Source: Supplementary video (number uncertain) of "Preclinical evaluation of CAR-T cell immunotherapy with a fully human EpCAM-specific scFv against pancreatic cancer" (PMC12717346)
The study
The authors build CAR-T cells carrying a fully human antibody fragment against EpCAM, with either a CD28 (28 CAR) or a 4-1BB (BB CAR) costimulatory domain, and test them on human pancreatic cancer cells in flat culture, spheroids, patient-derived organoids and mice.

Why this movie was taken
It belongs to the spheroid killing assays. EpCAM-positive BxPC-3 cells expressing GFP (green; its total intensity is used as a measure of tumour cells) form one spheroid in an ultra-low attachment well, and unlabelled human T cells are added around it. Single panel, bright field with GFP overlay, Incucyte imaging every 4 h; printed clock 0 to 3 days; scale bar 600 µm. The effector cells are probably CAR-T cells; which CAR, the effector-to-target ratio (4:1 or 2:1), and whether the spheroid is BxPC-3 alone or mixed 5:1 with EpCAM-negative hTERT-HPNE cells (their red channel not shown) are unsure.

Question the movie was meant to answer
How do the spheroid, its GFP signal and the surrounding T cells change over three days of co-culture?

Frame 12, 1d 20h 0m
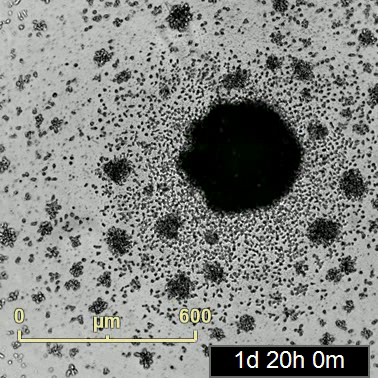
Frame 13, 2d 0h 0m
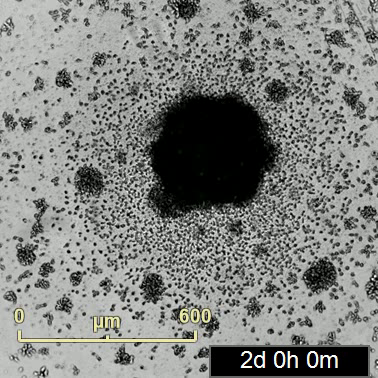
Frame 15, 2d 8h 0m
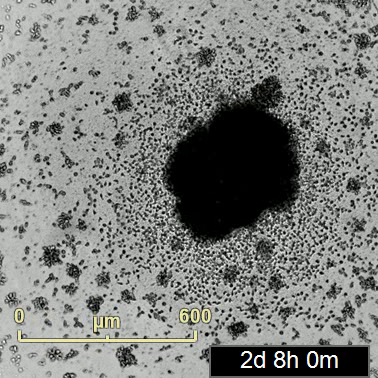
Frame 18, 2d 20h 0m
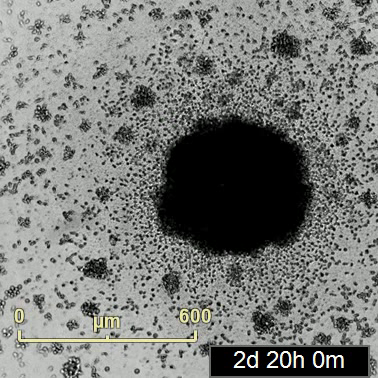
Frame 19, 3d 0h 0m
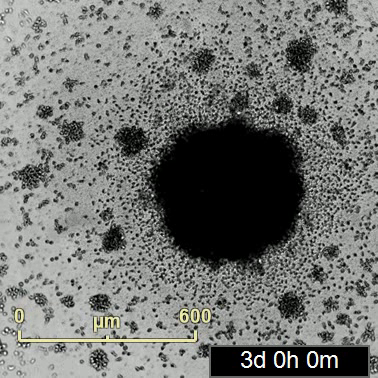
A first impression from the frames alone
The visible clump supply matches the mass's gain in area but not a spherical gain in volume. Frames: the mass widens from about 400 to about 505 µm (note values), while roughly eight clumps about 100-120 µm wide come close and then are no longer separate. My arithmetic: a disc of those widths gains about 75,000 µm², and a 110 µm clump covers about 9,500 µm², so about eight clumps are enough. A sphere would gain about 34 million µm³, and such a clump holds about 0.7 million, so almost fifty would be needed. Inference: either late growth is mainly a flat collar of T cells around the old spheroid on the well floor, or much volume comes from unseen single-cell arrival, T cell division inside or swelling. Spherical growth over the whole movie would need tens of thousands of T cells at about 10 µm each, perhaps comparable to or above the number added (not given). The threefold volume in the summary is therefore doubtful, and either answer changes how 'spheroid size' should be read in killing assays.

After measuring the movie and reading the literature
Dying tumour ball widens; depth remains unmeasured
After its green tumour signal has gone, the dark ball keeps widening by nearly a third, but a flat picture cannot tell whether it truly triples in volume, slumps outward, or is enlarged by T cells piling on and dividing.

What cannot be settled comes first: no movie shows the mass from the side, so its true volume is untested in 0 of 6 movies, and which cells fill it is unseen.

The widening itself is real. The mass goes from 388 µm across at 44 h to 502 µm at 72 h, after GFP has dropped to 2% of its start, whatever the threshold. It recurs in the one other single-spheroid killing movie opened (MOESM6). Late growth is about six to nine times smaller in two mixed killing movies and one mixed non-killing well. Fig. 3A shows the enlargement for both CARs at 4:1 and not for untransduced cells, but the paper never measures it.

The note's arithmetic holds roughly. Clumps near the mass sum to 1.11 times the area gain but only 15% of a spherical volume gain; in MOESM6, 0.77 times and 9%. The area match is not a mechanism: clump area does not predict the next interval's growth in either movie (n 7 each; p 0.18 and 0.76). A few mergers are convincing by eye.

A thin collar is unlikely. About 21 µm inside the edge, 273 of 288 rim sectors are darker than clumps 100-120 µm wide (MOESM6 260 of 288), whereas a genuine flat T cell carpet in MOESM4 is far paler. Against a steep, sphere-like wall, only 17 of 36 sectors pass at 13 µm at 72 h, down from 30 at 44 h, and MOESM6 does the same. Darkness is only a rough guide to thickness.

The number of T cells is inferable: 3000 tumour cells at 4:1 means 12,000, if this is the 4:1 well. A spherical gain needs about 60,000 ten-µm cells at 70% packing. These cells divide on BxPC-3 by day 5, so that is demanding, not impossible. Yet slumping needs nothing added: the 44 h volume flattened to about 231 µm tall gives the final outline, assuming a sphere at 44 h.

My reading is a thick, flattened, loosened mass with T cells added, about 55% likely for these two wells. One point against it: mixed wells, where the authors themselves invoke loosening, widen little late on. The threefold volume is unproven, as the note suspected.

The lesson is in print. PMC12839577 saw CAR-T-treated spheroids widen from below while the side view showed collapse; PMC8744335 found bound CAR-T cells enlarge spheroids. New here is only a supply budget for two wells. A side view at 44 and 72 h with T cell counts would decide.

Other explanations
1. Thin flat collar on the floor as main cause (about 7%). For: area sums are of the right size in this movie. Against: at 21 µm inside the edge 273 of 288 sectors (MOESM6 260 of 288) are darker than clumps 100-120 µm wide, while a real flat T cell carpet reads 102-106. Caveat: brightfield darkness is nonlinear and includes edge refraction and debris.
2. Near-spherical growth by T cell arrival and division (about 20%). For: CAR-T cells diluted CFSE on BxPC-3 by day 5; no clear late halo depletion. Against: late gain needs about 48,000 and whole gain about 60,000 ten-µm cells at 70% packing (MOESM6 about 80,000), against 12,000 added at 4:1; the 13 µm rim is paler than a sphere would suggest (17 of 36 sectors), within blur limits.
3. Swelling or loosening without flattening (about 13%). For: swelling proposed for HER2 CAR-T spheroids. Against: lobed outline where clumps attach.
4. Display or segmentation artefact (about 5%). Against: holds at three thresholds, repeats in MOESM6, visible in Fig. 3A.

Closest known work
Nearest: PMC12839577 (opened): B7-H3 CAR-T on DU 145 spheroids, width 300 to 450 µm over 9 days from below, side view showing collapse. Same: widening under attack and the warning about bottom views. Differs: target, tumour, slower, and no late clump mergers in the passages read.
PMC8744335 (opened): bound HER2 CAR-T cells increased BT474 spheroid size, contradicting fluorescence; swelling also suggested. Same: size misreads killing. Differs: agarose wells, 24 h, no supply budget.
Left as new: the supply budget, in 2 wells, for EpCAM CAR-T and BxPC-3.
PMC8225809 and PMC5951939: not opened, seen in checks.

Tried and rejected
Clump area as predictor of growth: no significant link in 2 of 2 movies, n 7 intervals each. Halo depletion as late source: no clear fall; cells are about 3 px wide, so counts are crude. First clump and rim script returned no output; rerun. Clump totals depend on threshold (72 h: 114,806 µm² in a check). In MOESM1/4 the clump finder merges the dense carpet into false large clumps, so it was not used there. Masks at 0 h in mixed wells may be slightly small (jump at 4 h). Rim test at 13 µm came out against a steep wall in both movies. Two searches found nothing closer.

